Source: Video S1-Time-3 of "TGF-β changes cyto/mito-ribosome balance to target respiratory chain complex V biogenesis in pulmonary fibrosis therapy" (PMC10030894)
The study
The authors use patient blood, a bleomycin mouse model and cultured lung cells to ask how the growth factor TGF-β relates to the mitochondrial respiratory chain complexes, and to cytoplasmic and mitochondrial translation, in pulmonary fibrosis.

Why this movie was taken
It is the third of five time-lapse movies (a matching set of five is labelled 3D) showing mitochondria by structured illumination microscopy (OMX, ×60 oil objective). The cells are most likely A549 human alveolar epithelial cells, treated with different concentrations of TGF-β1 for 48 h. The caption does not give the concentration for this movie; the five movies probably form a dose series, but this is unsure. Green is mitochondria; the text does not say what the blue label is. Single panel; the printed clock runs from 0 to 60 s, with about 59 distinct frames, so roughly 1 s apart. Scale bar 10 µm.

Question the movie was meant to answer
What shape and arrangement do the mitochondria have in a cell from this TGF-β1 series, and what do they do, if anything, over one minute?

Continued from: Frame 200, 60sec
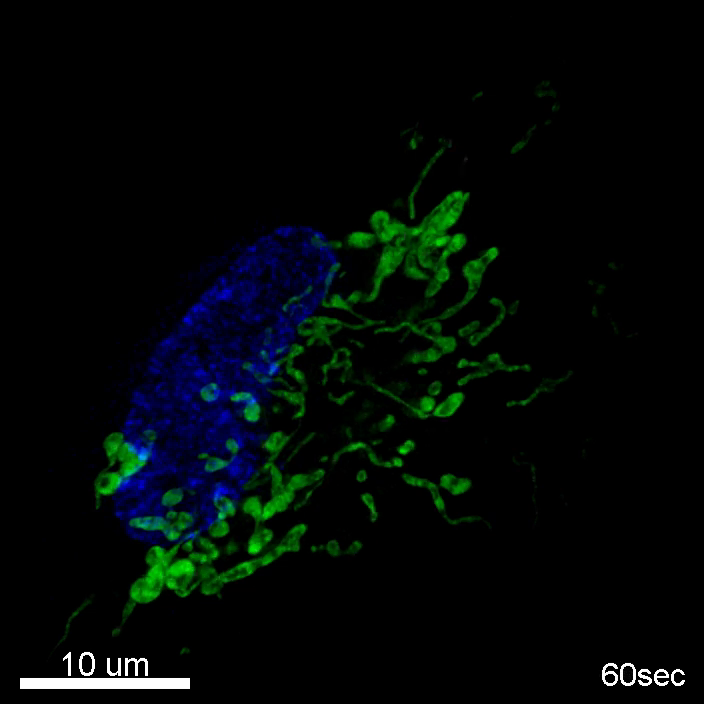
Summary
Mitochondria normally balance fusion, division, microtubule transport and membrane tension. In this cell they form a mixed population crowded on one side of the nucleus: thin, curled tubules beside it and thick clubs and globules near both its ends, already present at 0 s. Over the minute the thin tubules did most of the moving. A very fine, straight tubule lengthened by about 2.6 µm until 29 s, held until 39 s, then lost the same amount by 60 s. The tail beyond the lower cluster hooked back, extended again from 34 to 52 s and retracted about 2.4 µm by 60 s. The upper peripheral tubule joined a fragment early, folded at 40 s and lost that end at about 48 s. A globule's thin strand touched a curled tubule at 22–24 s, pulled back by 29 s and touched it again by 40 s. A fine peripheral mitochondrion probably travelled about 3 µm to a globule between 30 and 44 s. Such reversals suit motors pulling against membrane tension, though focus changes could mimic some. Swollen bodies mostly held position, but several rounded up.

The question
The movie answers the descriptive question clearly, apart from fusion and division. Mitochondria are mixed in shape, with slender tubules and swollen, sometimes dim-centred bodies clustered beside and at both ends of the nucleus. The same layout at 60 s shows no wholesale fragmentation or collapse; projected mitochondrial area changes by only a few per cent. Over one minute, fine processes extend, retract and touch, while the globules stay nearly fixed. The best candidate for division is in the lower cluster, where the branched tubule parts from the thick rod at about 36–38 s and then leaves a bead behind at about 54 s; fusion remains unproven. It says nothing on whether TGF-β1 caused this: the dose is unknown, and neither an identified control nor respiration is shown. Across the five movies of the set, the share of thick mitochondria does not rise or fall steadily with movie number, and the first has at least as many as this cell.

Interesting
First, thin and swollen mitochondria coexist in one cell, and only the thin ones move much. Bulk, crowding or anchoring may hold the globules. I am confident of the difference, unsure of its cause. Tracking with labelled microtubules and a membrane-potential dye would test whether globules lack tracks or energy.

Second, fine processes repeatedly grow and withdraw. In other cells, KIF5B pulls thin tubules from mitochondria, rapidly extending and retracting them along microtubules, and their fusion builds networks [PMC7478960]. The straight tubule's shaft brightened as it shortened, which favours real withdrawal over loss of focus. I am confident of the reversals, less so of the mechanism. Depolymerizing microtubules or depleting KIF5B should stop outgrowth.

Third, some bodies became rounder. On the far flank, a curved club drew in its free arm by over 1.5 µm and became a bulb by 60 s; beside the thin strand, a forked body became an oval by 40 s; a peripheral fragment became two linked beads. So local rounding occurred without clear net swelling. The matching 3D recording appears to show this same cell with slimmer rods where the upper clubs lie. Surface rendering may thin them and the order of recording is unknown, but rounding from light stress or handling, rather than TGF-β1, deserves testing with lower light doses, untreated cells and electron microscopy.

